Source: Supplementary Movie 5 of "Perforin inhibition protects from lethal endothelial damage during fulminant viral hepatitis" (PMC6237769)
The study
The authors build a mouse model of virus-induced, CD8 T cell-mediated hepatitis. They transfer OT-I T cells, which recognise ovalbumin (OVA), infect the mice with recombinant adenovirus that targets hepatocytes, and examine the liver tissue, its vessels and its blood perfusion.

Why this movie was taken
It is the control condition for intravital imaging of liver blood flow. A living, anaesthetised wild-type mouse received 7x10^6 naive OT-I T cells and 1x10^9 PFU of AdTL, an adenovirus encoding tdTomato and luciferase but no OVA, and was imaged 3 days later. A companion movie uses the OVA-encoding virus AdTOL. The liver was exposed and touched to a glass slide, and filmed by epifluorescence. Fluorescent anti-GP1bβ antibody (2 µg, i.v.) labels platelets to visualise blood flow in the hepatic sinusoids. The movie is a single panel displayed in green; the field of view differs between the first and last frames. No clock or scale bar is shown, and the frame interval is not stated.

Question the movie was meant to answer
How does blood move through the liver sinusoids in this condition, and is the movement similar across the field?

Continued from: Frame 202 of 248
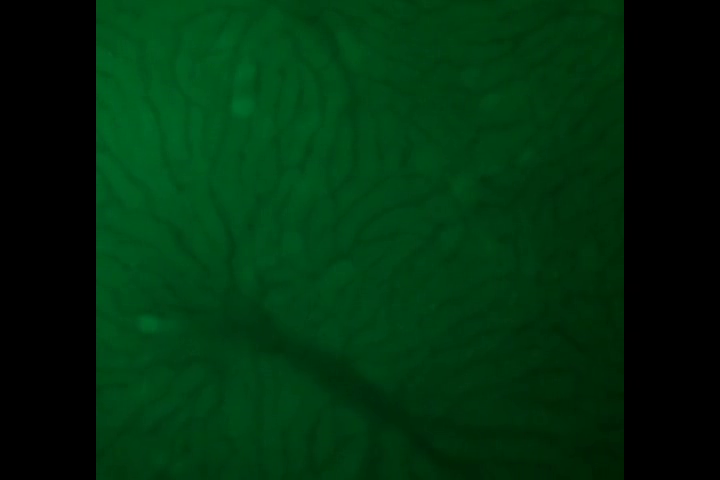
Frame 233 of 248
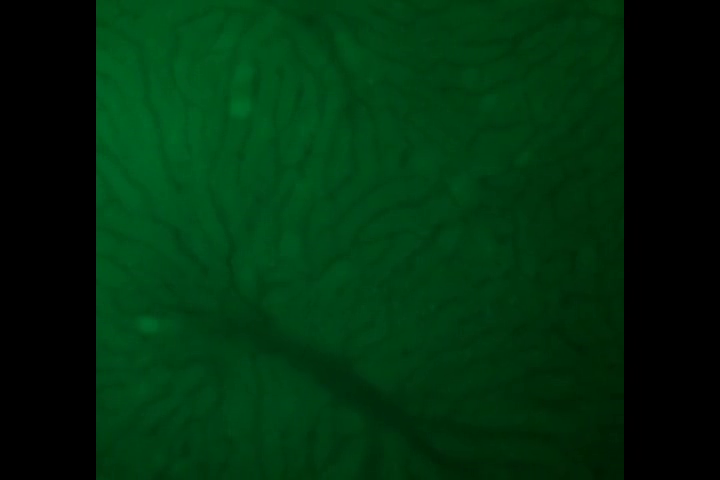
Blood keeps draining to the second vessel, and one platelet is caught in the act of stopping. Three probable platelets move toward the vessel, from the parenchyma above and from the first trunk's side, at about 0.1–0.25 of the plate spacing per frame. Another appears at the edge of the arching channel near frame 221, moves less than one plate spacing beyond it, halts by about frame 228 and stays there for the rest of the interval. The halt shows that at least one fixed speck was a mobile cell or particle first, which favours a lodged platelet over static autofluorescence. A pause on a Kupffer cell is possible, but nothing here labels one.

Farther out on the dim flank a brief track runs away from this vessel; it may belong to a neighbouring territory or be a false link.

The tissue rests apart from a short excursion and return near frames 204–210, again like a breath. The tortuous sinusoid at the junction darkens in short stretches and smooths out without a lasting change in course or calibre; red cells or focus could do this. Sinusoids on the dim flank look similarly open, and no aggregate grows.

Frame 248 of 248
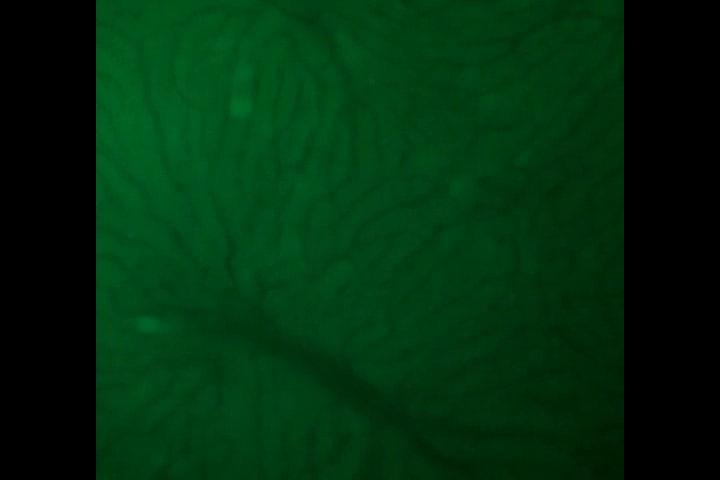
The second vessel is still receiving blood as the movie ends. In the tortuous sinusoid at its junction, a platelet creeps in, holds almost still around frames 240–243, then moves on and reaches the junction by the last frame. Such a pause and release would fit a brief adhesive contact or a momentary stall of red cells ahead of it. Nearby, two fast, faint specks run toward the vessel at about a third to half of the plate spacing per frame. Neighbouring sinusoids therefore share a direction but not a speed.

The platelet that stopped beyond the arch remains at the same spot with steady brightness. It does not grow or gather others, so this is a single arrest rather than a developing thrombus.

Short stretches of sinusoid still darken and fade while course and calibre persist, as passing red cells or focus changes would cause. The network, with AdTL and no OVA target, shows no visible plugging, collapse or aggregate growth on either the bright or the dim flank. Inward flow on several sides supports a central vein here, although true speed cannot be given without a clock and scale.

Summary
Liver sinusoids are capillaries that carry blood between hepatocyte plates, from portal venules to central veins. Here they appear as dark, branching channels, probably because red cells absorb light, while hepatocytes glow weakly. Platelet-sized specks can be followed along them. Around the first trunk (frames 1–43) they move outward on both flanks, so this vessel supplies blood and is most likely a portal venule. Around the second, which comes into view between frames 43 and 68, they move inward (clearest at frames 81–99, 146–158 and 174–248), so it drains the bed and is most likely a central vein. The parenchyma between them forms a portal-to-central path. Separately, the whole liver surface slides sideways from about frame 20, pauses at about 73–97 and rests from about 178, probably by stage movement; brief excursions near frames 18, 76, 140 and 204 look like breaths. Sinusoids keep their branching and approximate calibre, and no platelet aggregate grows. AdTL supplies no OVA, so the OT-I cells should lack a cognate target; open, flowing sinusoids fit that expectation. No clock or scale is shown, so true speeds and durations are unknown.

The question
Largely yes for direction, partly for evenness. Blood leaves the first vessel and enters the second, from above, from the first trunk's side, from below and, more weakly, from the dimmer flank. Direction is consistent across nearly all traceable platelets. Pace is not uniform: they cover about 0.05–0.5 of the plate-to-plate spacing per frame, and neighbouring sinusoids differ about threefold at frames 81–99. Only bright or slow enough platelets can be followed, so these are not mean blood speeds, and the dim flank is too faint for a speed comparison. No plugging, collapse or clearly unperfused region is evident. Moving specks are also present in the companion AdTOL movie, somewhat slower per frame, but brightness differs and frame interval and scale are not stated, so that difference cannot yet be tied to antigen.

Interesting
First, platelets sometimes stop. One halts beyond the arching channel near frame 228 and stays to the end; another hesitates in the tortuous sinusoid at about 240–243 and then moves on into the junction. I am fairly sure of both movements, less sure of the cause. Touch-and-go contact with Kupffer cells is known under basal conditions (PMC8976409). Anti-F4/80 co-labelling, with an isotype control, would test it.

Second, a few bright, hepatocyte-sized bodies, some in adjacent pairs along a plate (frames 99–248), move with the tissue. They could be AdTL-infected cells whose tdTomato leaks into this channel, or dying or strongly autofluorescent hepatocytes. I am fairly sure they are resident cells, but unsure which. Imaging tdTomato separately, with a viability dye and uninfected controls, would tell.

Third, unequal speeds in neighbouring sinusoids (frames 81–99 and 146–158) may reflect differences in calibre, path length or upstream tone. Confidence in the difference is moderate and in the cause low. Fast imaging of labelled red cells would measure it, and glutamine synthetase staining afterwards would confirm the pericentral side.

